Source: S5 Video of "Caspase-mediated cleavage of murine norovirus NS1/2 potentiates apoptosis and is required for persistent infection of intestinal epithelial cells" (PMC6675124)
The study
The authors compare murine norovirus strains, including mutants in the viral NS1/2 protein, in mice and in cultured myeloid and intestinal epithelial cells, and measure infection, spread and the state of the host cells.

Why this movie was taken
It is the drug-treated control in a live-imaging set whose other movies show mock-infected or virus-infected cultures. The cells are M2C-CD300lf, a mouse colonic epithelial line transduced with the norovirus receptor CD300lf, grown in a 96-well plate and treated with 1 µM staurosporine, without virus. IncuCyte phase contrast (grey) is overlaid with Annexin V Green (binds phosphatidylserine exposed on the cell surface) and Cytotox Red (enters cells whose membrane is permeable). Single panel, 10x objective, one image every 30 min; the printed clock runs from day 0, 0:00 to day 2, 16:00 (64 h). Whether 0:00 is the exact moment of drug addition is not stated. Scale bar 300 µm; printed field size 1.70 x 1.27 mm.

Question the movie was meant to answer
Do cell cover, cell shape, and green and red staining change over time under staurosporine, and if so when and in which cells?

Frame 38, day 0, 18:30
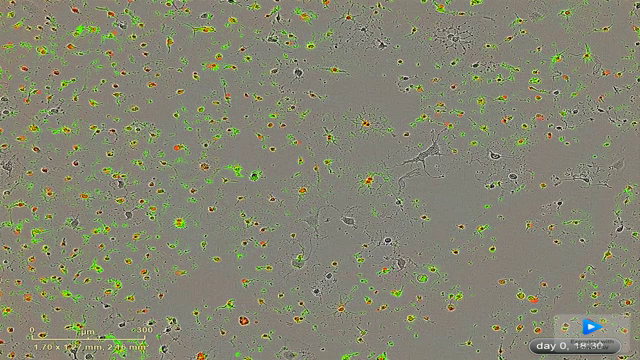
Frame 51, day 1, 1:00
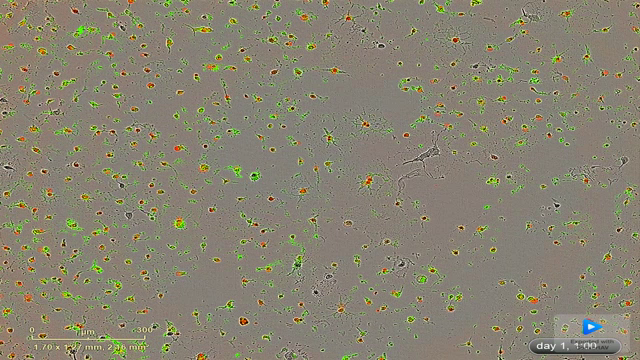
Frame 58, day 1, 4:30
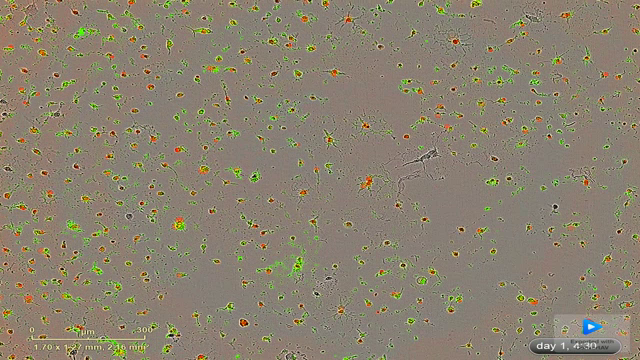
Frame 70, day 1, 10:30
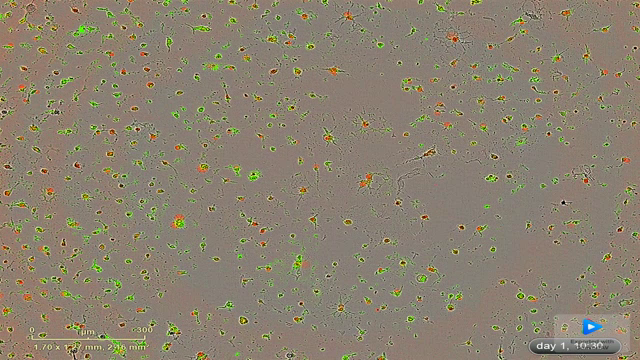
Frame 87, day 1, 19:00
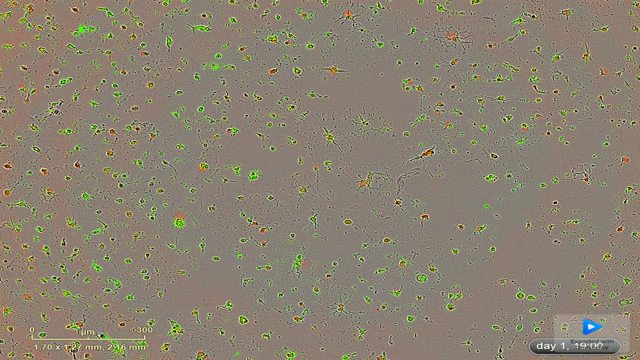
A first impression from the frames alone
Late-dying cells with little Annexin V keep Cytotox longer, suggesting two classes of corpse. Seen: the two hooked cells exclude both dyes until about 16:00, pull in their tails, and take up Cytotox by 17:00 to 18:30 with little Annexin V. They remain dark, Cytotox-stained and poorly Annexin V-labelled into day 2, 16:00, while many strongly Annexin V-positive neighbours lose Cytotox during day 1. Known: caspase-activated nucleases degrade DNA in apoptosis, whereas cells that rupture by other routes can keep more intact DNA. Inference: these cells may die with little caspase activity, exposing less phosphatidylserine and degrading DNA less. The simpler alternative is that they ruptured later and their signal has had less time to decay.

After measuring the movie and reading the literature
Two late-dying cells keep their death dye longer
Two cells that ruptured late under staurosporine kept the red DNA dye unusually long after a weak green start, but 22 of the 28 dead cells with the weakest early green lost red earlier than that, so weak green does not by itself mark a long-lasting corpse.

What cannot be tested comes first: this movie has no caspase or DNA-integrity readout, so the proposed cause is untested. What can be tested is whether weak green staining marks corpses that hold red.

Staurosporine kills this epithelial layer over many hours. Most cells become green (phosphatidylserine exposed) and red (membrane open), and over the next day or so lose red while staying green. The two hooked cells behave largely as described. Both exclude dye until about 16 h, pull in their tails and are red by 17 h. In their first six hours as corpses they are among the least green of 273. They still carry red at 64 h, when 4 of 4 traced neighbours have had little since about 40 h. One claim fails for one of the two: cell A becomes as green as most neighbours by about 37 h.

Later rupture generally means later red loss (slope 0.91), with a median dwell of 23-28 h in each onset group. It does not suffice here: a neighbour that ruptured at the same time lost red by about 35 h, and the hooked cells sit at the 74th and 91st percentile of 35 corpses matched for rupture time.

Does weak green mark the holders? Not as a rule: 22 of the 28 lowest-green corpses lost red before 60 h. Of 22 that held it, 6 were in the lowest green decile and 6 above the median. The adjusted hazard ratio per SD of early green is 1.03 [0.90-1.19].

Several measurements go against a flat no. Low-green cells are over-represented among holders (6 against 2.3 expected, p=0.008). Late ruptures with weak green dwell 37 against 26 h, although this falls to p=0.11 without the two index cells and is absent with peak green. Ruptures at 12-16 h show the reverse. A two-component fit, with about 5% of corpses hardly losing red, beats a single bell curve, so a small class of slow corpses is possible; early green does not define it. Some tracks are wrong on inspection. The other four movies show the opposite sign, in a weak test.

The paper plots the population version: Cytotox falls after about 16 h with Annexin held (Fig 10A), and Annexin-negative dead cells appear after staurosporine (Fig 9D). Necrotic cells can also fragment DNA through DNase gamma, so dye retention alone would not show low caspase activity.

Conclusion: two real, slow, late corpses in one well. The Annexin-defined class is not supported; a small late subgroup is not excluded, and a caspase reporter with inhibitor and TUNEL would decide.

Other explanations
(1) Low-caspase death with less DNA degradation, the reader's idea (about 15%). For: the enrichment above; among ruptures at 16 h or later the lowest fifth in early green dwell 37 against 26 h (p=0.03, n=11); in the left strip 3 low-green cells outlast 5 greener ones. Against: chosen after looking; without the two index cells p=0.11, and with peak green p>0.2; ruptures at 12-16 h show the opposite (rho +0.35, p=0.003, n=72); ruptures before 16 h show no gain. No caspase or DNA readout; necrotic cells can also ladder DNA through DNase gamma (PMC3846476).
(2) Later rupture alone (about 10%). For: slope 0.91. Against: the neighbour x35,y149 ruptured with them and lost red by about 35 h; their dwell of 43.5 and >52 h is the 74th and 91st percentile of 35 cells rupturing within 2 h.
(3) Slow dye entry into a tight, retracted corpse (about 10%). For: in A red and green both climb over 10-20 h. Not testable here.
(4) Haze, bleaching or display artefact (about 5%). Against: neighbours within about 30 pixels lose red in the same frames. Left-right position does matter: cells further right hold red longer (HR about 0.81 per SD), yet these two are on the left.

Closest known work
Nearest: PMC6675124 (source; passages and Figs 8-11 opened): falling Cytotox with held Annexin under staurosporine, at population level, and Annexin-negative dead cells by flow.
PMC5261025 (passages opened): live Annexin V with YOYO3 or DRAQ7 in staurosporine-treated cells, Annexin first; same two-dye logic, no corpse dye half-life in the passages read.
PMC3846476 (passages opened): staurosporine ladders DNA without DNase gamma, and necrotic cells ladder when DNase gamma is present; bears on the premise, does not measure dye retention.
Left as new: only the per-corpse dwell times and their weak, inconsistent link to early green. Other searches (titles and openings only) found no paper on this link, which is not proof that none exists.

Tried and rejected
Rejected: a general low-Annexin/long-Cytotox rule (22 of 28 lowest-green corpses lose red before 60 h); rupture time as sole cause for these two; bleaching or focus as sole cause; and my own first wording that dwell is one broad distribution (BIC).
Tried: survival analysis with onset, position and red peak; strata and left/right split; ring background with three half-off thresholds, adjusted rho -0.10 (p=0.10), -0.07 (p=0.26) and +0.13 (p=0.03); 27 late-subset cuts with and without the index cells: 7 of 27 reach p<0.05 with them, 0 of 27 without. At the 0.5 threshold late low-green cells dwell 35.75 against 25.5 h (n=14, index cells included; at 0.7, 19.75 against 19.0).
Standard errors in a check came from an approximate Hessian; quoted intervals are from a check.

